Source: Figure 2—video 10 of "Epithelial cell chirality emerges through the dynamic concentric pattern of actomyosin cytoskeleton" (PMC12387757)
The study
The authors culture isolated human Caco-2 cells (colorectal adenocarcinoma epithelial line) sparsely on collagen-coated glass, film them live, and use inhibitors and siRNA to ask which cytoskeletal components affect left–right asymmetric (chiral) behaviour inside a single cell.

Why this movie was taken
It is the vinculin knockdown test. Vinculin is a focal adhesion protein; cells were treated with siRNA against it, and knockdown effects were examined at 5 days. Left panel: differential interference contrast (DIC), used in the paper to follow the nucleus by its nucleoli and the texture of the cytoplasm. Right panel: the same field in fluorescence, Lifeact-RFP (red), which reports F-actin. The methods describe spinning-disk imaging every 15 min, with maximum projections of 7 planes 0.5 µm apart. The printed clock runs from 0 to 12 hr. Scale bar 20 µm.

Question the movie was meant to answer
When vinculin is depleted, how are the actin bundles arranged, especially near the cell edge, and do the nucleus and cytoplasm move, and if so in what way?

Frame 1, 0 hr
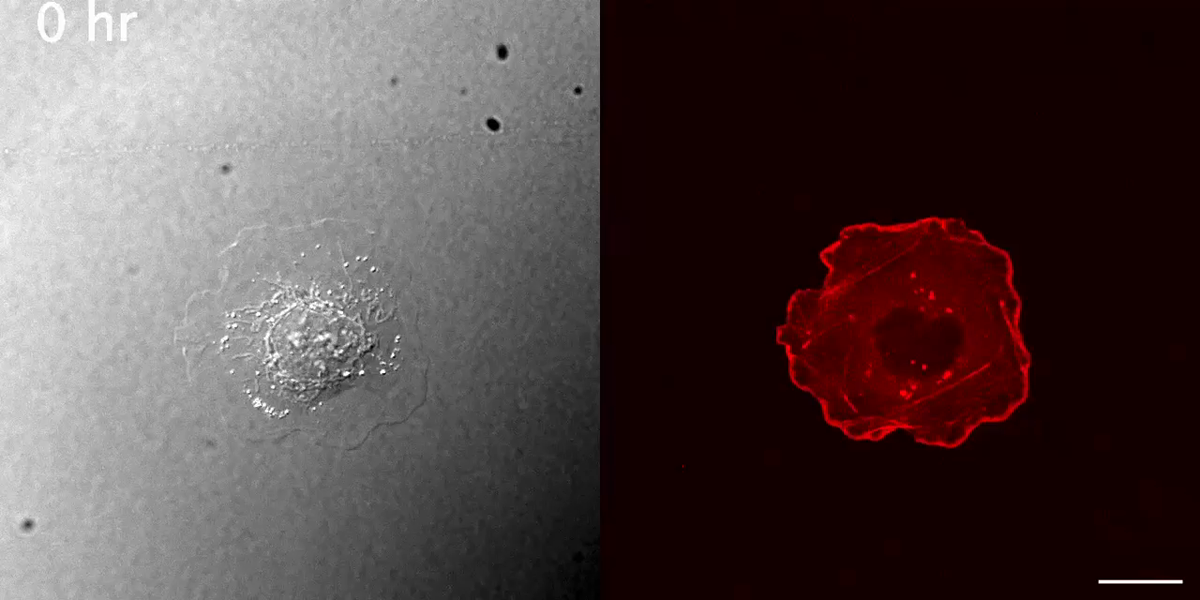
A single Caco-2 cell has spread on collagen with no neighbours, so any left–right bias in its movement has to come from its own cytoskeleton. In spread cells generally, integrins grip the matrix, and talin and vinculin couple them to actin. Actin polymerises at the edge and flows inward, and bundles anchored at adhesions or compacted into arcs are pulled on by myosin II. Those forces can reach the nucleus and cytoplasm. Vinculin strengthens the adhesion–actin link, so depleting it asks whether that link is needed to organise the bundles and drive directed internal motion.

Here the cell is flat and roughly round, close to 60 µm across, with no obvious front. Lifeact is strongest in a thin, scalloped rim, probably lamellipodial actin and small ruffles, so edge assembly persists. Inside, the cell has only a few long, straight bundles: several run as chords beside the nucleus or along the margin, rather than forming a regular set of radial fibres. That sparseness may reflect weakened anchorage, but one frame without a control cannot show it. Actin-rich puncta of uncertain identity, perhaps vesicle-associated, surround the Lifeact-poor nucleus. In DIC, granules and filamentous organelles, probably mitochondria, crowd around the central nucleus, providing texture for tracking any rotation.

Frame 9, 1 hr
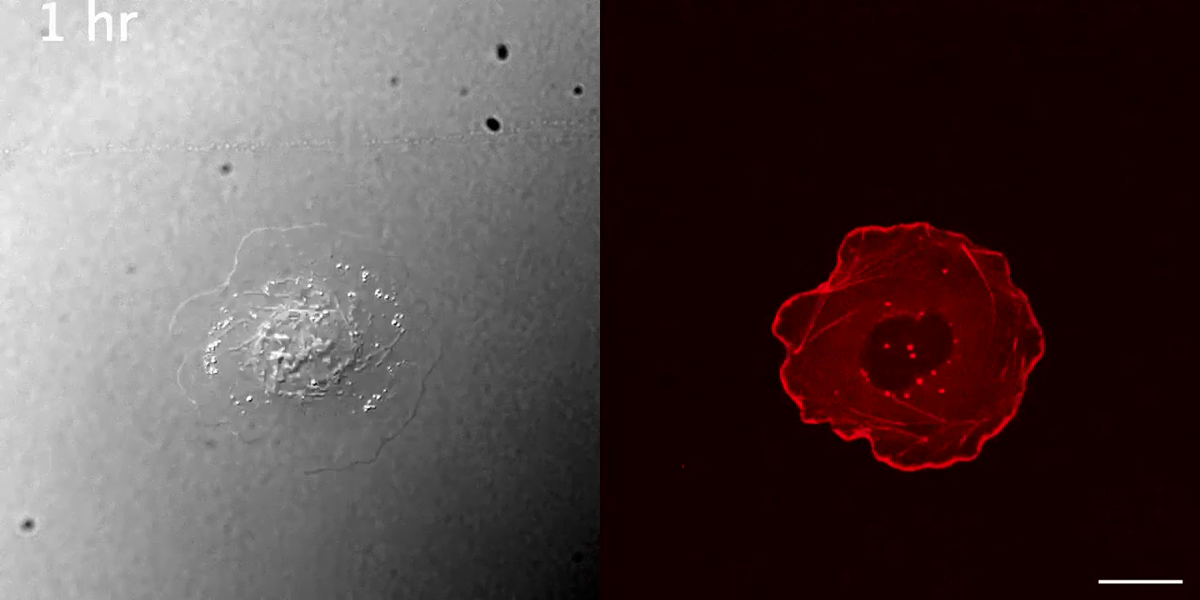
The nucleus and cytoplasm are turning clockwise, as displayed, while the cell stays roughly in place. The notched nucleus passes through successive tilts, upright partway through, and its nucleoli sweep round with its outline, about two-fifths of a turn in roughly 90 minutes. Because internal texture and outline agree, reshaping cannot explain it. DIC granules go the same way more slowly: those at the lower left move to the left flank, those above the nucleus move right, and those on the right shift down.

Actin reorganises as this happens. The straight bundle below the nucleus is lost, and new bundles there go from nearly level to sloping the other way. Long bundles now skirt the nucleus as a loose tangential swirl, while one on the left holds its place, perhaps anchored. Rim polymerisation continues, pushing lobes out at the left and lower edges. Sideways actomyosin flow probably drags the organelles. If knockdown is effective, this early turning suggests that full vinculin levels are not required.

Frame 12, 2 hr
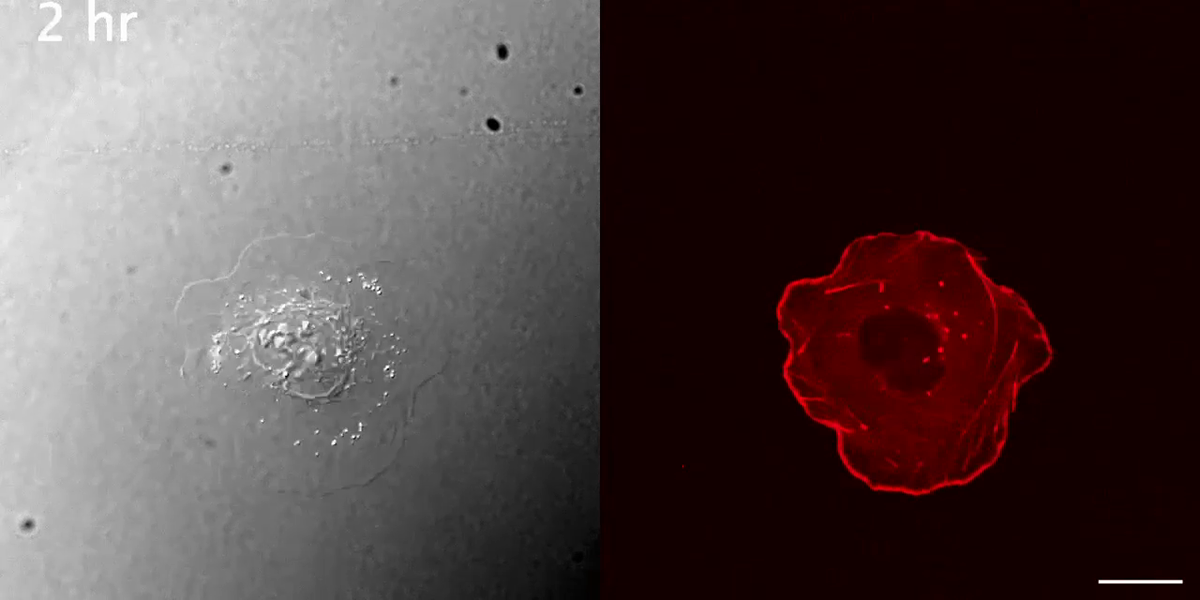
The nucleus and surrounding cytoplasm keep turning clockwise as displayed, so the early motion was not a brief jostle. The elongated nucleus swings from tilting up to the right, through nearly level, to tilting down to the right, close to a quarter turn within the hour. Granules agree: the group at the lower right travels beneath the nucleus, while those above it shift right and down. The granule cluster on the left flank barely moves, so the cytoplasm does not turn as one rigid body.

The actin bundles do not rotate as a fixed wheel either. A curved bundle to the right of the nucleus stays and lengthens, and steep bundles gather along the lower right margin, while the left chord fades and the level bundles below disappear. Meanwhile the edge advances as lobes below and to the right, with bundles flanking the indentations between them, perhaps where remaining adhesions resist. Probably, tangential actomyosin flow turns over bundles while dragging the interior round.

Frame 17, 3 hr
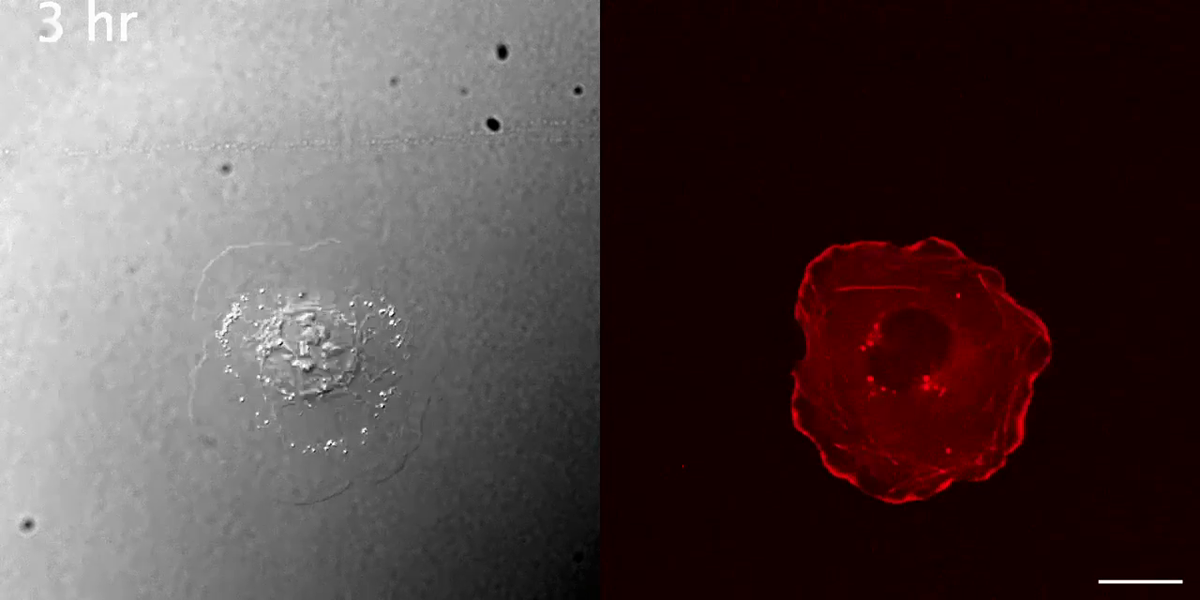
The cell interior keeps turning clockwise as displayed, now for a third hour. The elongated nucleus swings from tilting down to the right, through upright, to tilting down to the left, roughly another quarter turn. The actin-rich puncta beside it travel from its right side beneath it, and others appear along its left side. An outlying punctum above and to the right only creeps, so motion is faster near the nucleus than farther out, like a shearing fluid. The left granule cluster, nearly stationary before, now spreads upward, joining the circulation.

Bundles again fail to turn with the nucleus: the level one above it lengthens and persists, probably anchored at its ends, while the right-hand arc fades and fine bundles appear along the lower margin. The edge fills its indentations as the left flank draws in slightly, making the outline more even. With the outline changing so little, whole-cell turning is an unlikely cause; internal actomyosin flow remains the likelier driver, though myosin is not imaged.

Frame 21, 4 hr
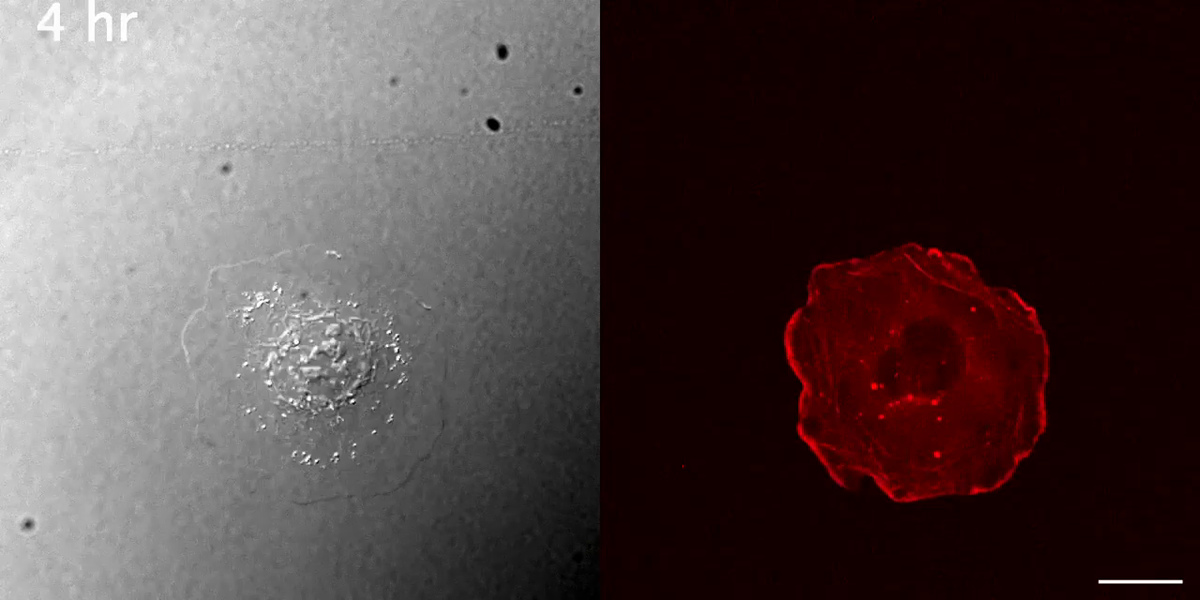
The cell's internal rotation slows but does not stop: the nucleus turns about 30° clockwise in some 45 minutes, roughly half its earlier rate. The nucleoli shift round, and the two-lobed, Lifeact-poor nuclear area still tilts down to the left but lies nearer to level, while the nucleus moves a few micrometres down and right. Clockwise drift persists in the periphery: the left-flank granules climb above and left of the nucleus, although those below barely advance. The outlying punctum moves much as the nucleus does, so it is weak evidence for rotation.

The bundles are again replaced. The level one above the nucleus shortens and vanishes, so it was not stably anchored as I suggested. Fine, steep bundles now line both flanks, and a long curved one lies inside the upper right margin, giving a broken array roughly parallel to the edge, not radial fibres. The left edge protrudes while a notch opens at the lower left. The slowdown may reflect loss of a coherent tangential pull during this turnover, but one cell cannot tie it to vinculin.

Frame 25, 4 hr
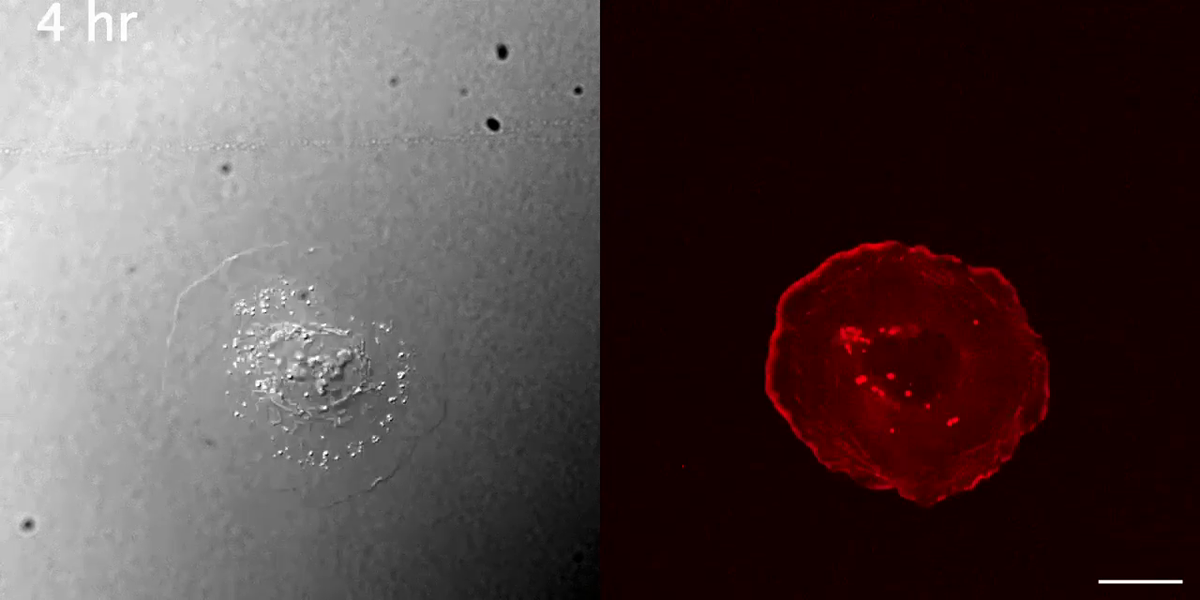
The interior turns faster again, clockwise as displayed, after the slower interval. The Lifeact-poor nucleus swings from tilting down to the left, through level, to tilting slightly down to the right, roughly an eighth of a turn within the same clock hour, still short of its initial pace. Granules under the nucleus spread left, and those on its right edge down. Actin-rich puncta collect left and above the nucleus, but new ones appear too, so they are weaker evidence.

The edge now spreads more evenly: Lifeact-rich actin fills the left and lower-left notches, and the left margin advances about 5 µm behind a nearly continuous rim, suggesting widespread lamellipodial assembly. The steep left bundles and long upper-right bundle fade, leaving short, edge-parallel bundles mostly along the lower margins. Turning quickens although bundles remain sparse, which weakens my link between bundle turnover and the slowdown. A finer actomyosin meshwork may supply the drag, though its flow is not resolved here.

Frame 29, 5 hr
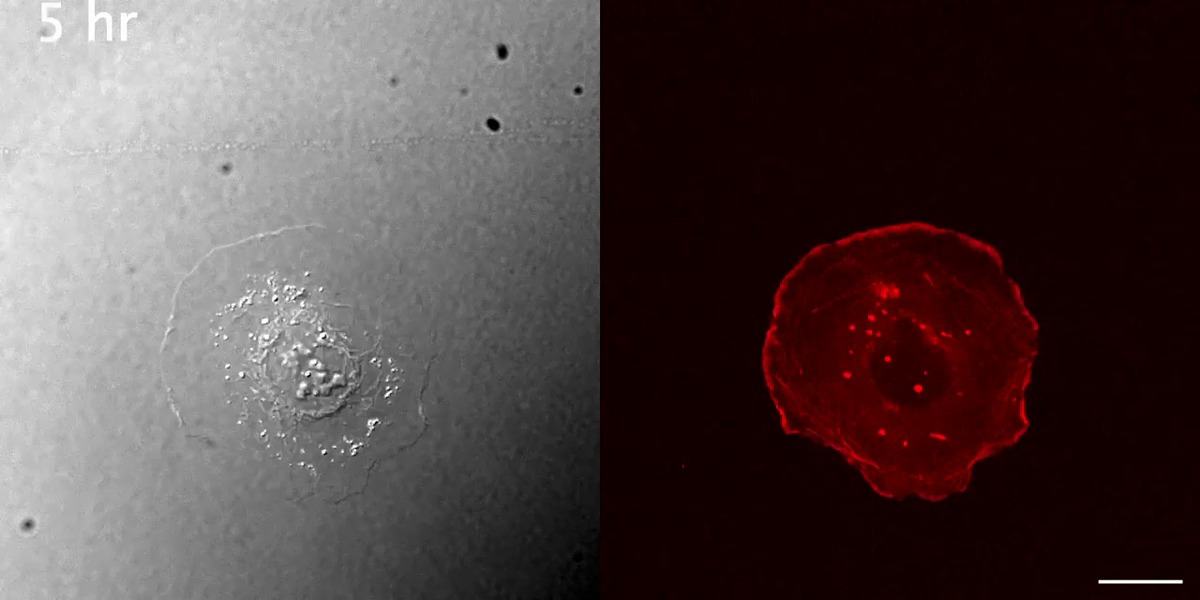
The interior keeps turning clockwise, as displayed, roughly an eighth of a turn. The dense group of actin-rich puncta stays recognisable as it travels from the nucleus's upper left to just above it, making it better evidence than the scattered puncta. Nucleoli shift from a nearly level array to one tilting down to the right, and granules on the right flank move down. Their agreement suggests that the nucleus and perinuclear cytoplasm are mechanically coupled. The Lifeact-poor nuclear area also becomes rounder, so its outline now reports turning less well than the nucleoli.

The margin remodels unevenly: the top advances about 4 µm while the right side draws in, and a lower lobe emerges between two indentations. Bundles gather along the lower-left margin up to that lobe's base, perhaps spanning surviving adhesions, while thin bundles form above the nucleus. No regular radial array develops, so rotation continues without one; a tangentially flowing actomyosin meshwork remains a plausible but unseen driver.

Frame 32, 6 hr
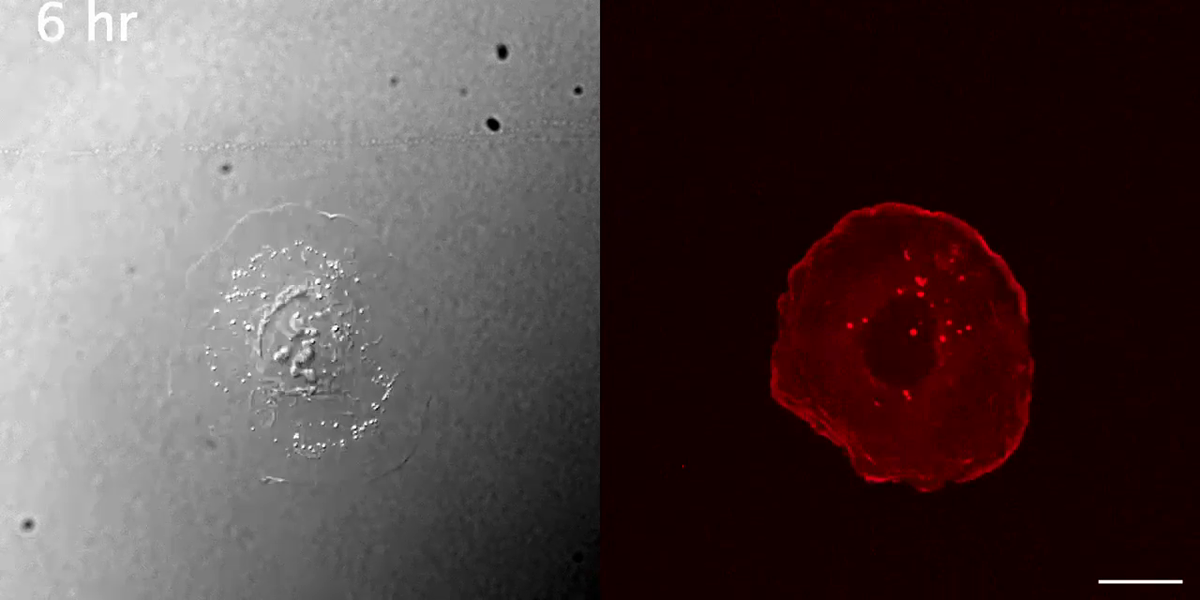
The nucleus and perinuclear cytoplasm turn clockwise, as displayed, by about another eighth of a turn. Nucleoli swing from tilting down to the right to a nearly upright array, and the dense group of actin-rich puncta sweeps from just above the nucleus to its upper right. Meanwhile the nucleus drifts roughly 5 µm up and left, the opposite sideways direction, so simple translation cannot explain the puncta's path. The group loosens and dims as it travels, perhaps because its members disperse or leave the imaged planes.

The margin keeps remodelling: the top advances 4–5 µm, a notch opens and refills at the upper right, and the lower-right indentation fills. At the lower left, actin briefly spreads into the concavity, then draws back as edge-parallel bundles reappear. These are therefore probably reassembled, perhaps at a site where adhesion and contraction recur, rather than stable cables. The fine bundles above the nucleus disappear, and no regular radial array forms. Rotation thus continues through repeated bundle loss, consistent with drag from a less conspicuous actomyosin network.

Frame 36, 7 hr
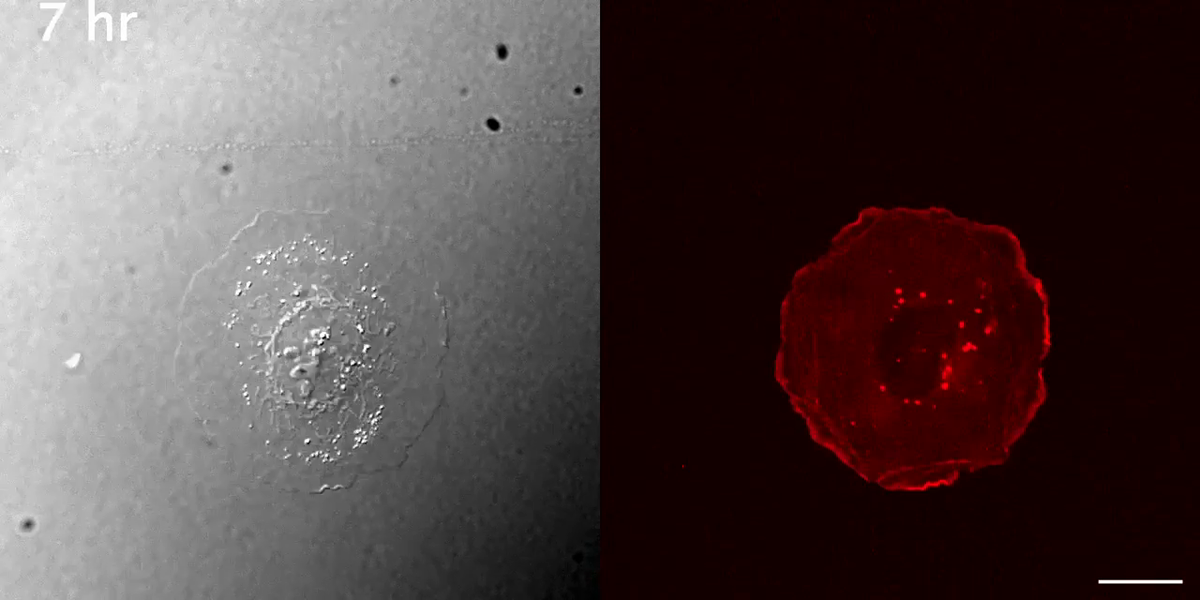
The nucleus and perinuclear cytoplasm continue clockwise, as displayed, but the nucleus turns more slowly, by only about a twelfth of a turn. The nucleoli pass through upright to tilt down to the left, while actin-rich puncta hug the nuclear border as they shift from its upper right to its right and lower right, faster than the nucleus itself. Puncta on its left probably climb to its upper left. Movement in opposite vertical directions on the two sides argues for rotation rather than the nucleus's drift of a few micrometres rightward. Puncta again form a compact group, so the earlier loosening need not mean dispersal, though individual identities are uncertain.

The cell becomes rounder mainly because lamellipodial actin carries the right and upper-right margin out by about 4 µm, after a notch on the right opens and largely closes, while the left side draws in by 1–2 µm. Fine level bundles low in the cell give way to one chord across the base of the lower lobe, perhaps anchored at both ends. Other bundles remain faint and mostly edge-parallel. Protrusion and bundle assembly therefore continue without a regular radial array, as does the turning.

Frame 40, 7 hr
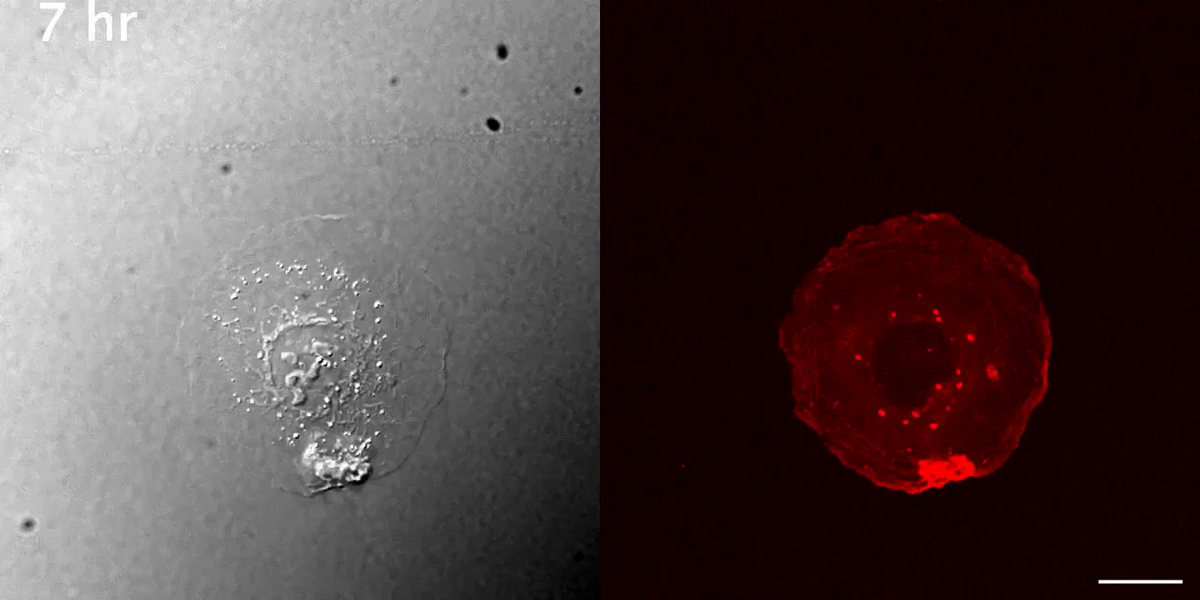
The nucleus keeps turning clockwise, as displayed, but by only about 20° in some 45 minutes, well under half its opening rate. Around it the cytoplasm still circulates: actin-rich puncta that flanked the nucleus's right side now lie mostly at its lower right and beneath it, and a diffuse actin patch farther out moves down by several micrometres. The nucleus is therefore beginning to lag the puncta beside it.

The cell has also acquired a lumpy mass over its lower margin, which appears abruptly in DIC, out of focus at first, before it becomes strongly Lifeact-positive. A floating cell fragment probably settled there; contraction or blebbing by the cell itself is less likely, since the margin beneath stays spread. Its late signal could come from fragment actin settling into the imaged planes or from actin recruited by the cell.

The rim becomes ragged and dimmer as edge-parallel bundles gather at the upper left and lower left, suggesting partial withdrawal of protrusion and compaction into arcs. Regular radial fibres remain absent, yet rotation persists.

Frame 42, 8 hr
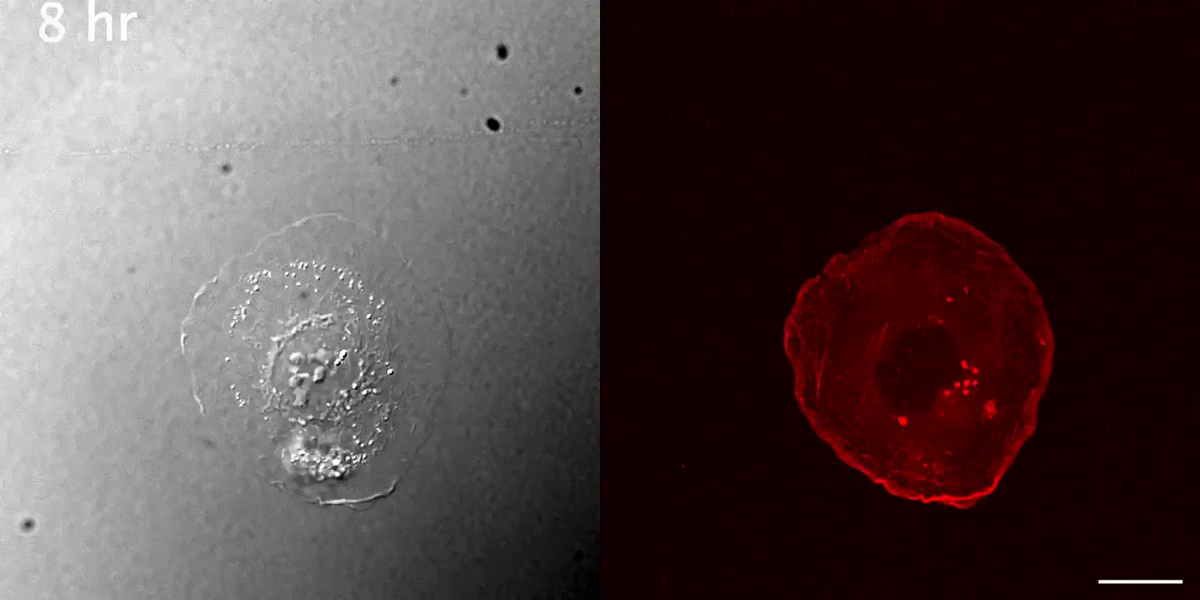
The cytoplasm beside the nucleus keeps turning clockwise, as displayed, while the nucleus almost stands still. Actin-rich puncta from its upper right come down to join a compact group at its lower right, and the diffuse actin patch farther out descends about 8 µm. The nucleoli, still a recognisable set, turn by less than 10° in about half an hour, so the cytoplasm is now slipping past the nucleus. A punctum at the lower left barely advances, so the flow remains uneven.

The lumpy mass stays strongly Lifeact-positive midway, then loses most of that signal but persists in DIC. Actin recruited by the cell and then released, or a fragment moving out of the imaged planes, would both look like this. Actin transfers prominence to the margin below, which extends beyond the mass.

The rim first pulls into notches, then refills as a smoother, nearly continuous band, suggesting renewed lamellipodial assembly. Edge-parallel bundles at the upper and lower left fade, while a few steep ones appear along the left flank and beside the nucleus. Cytoplasmic turning still proceeds without a regular radial array.

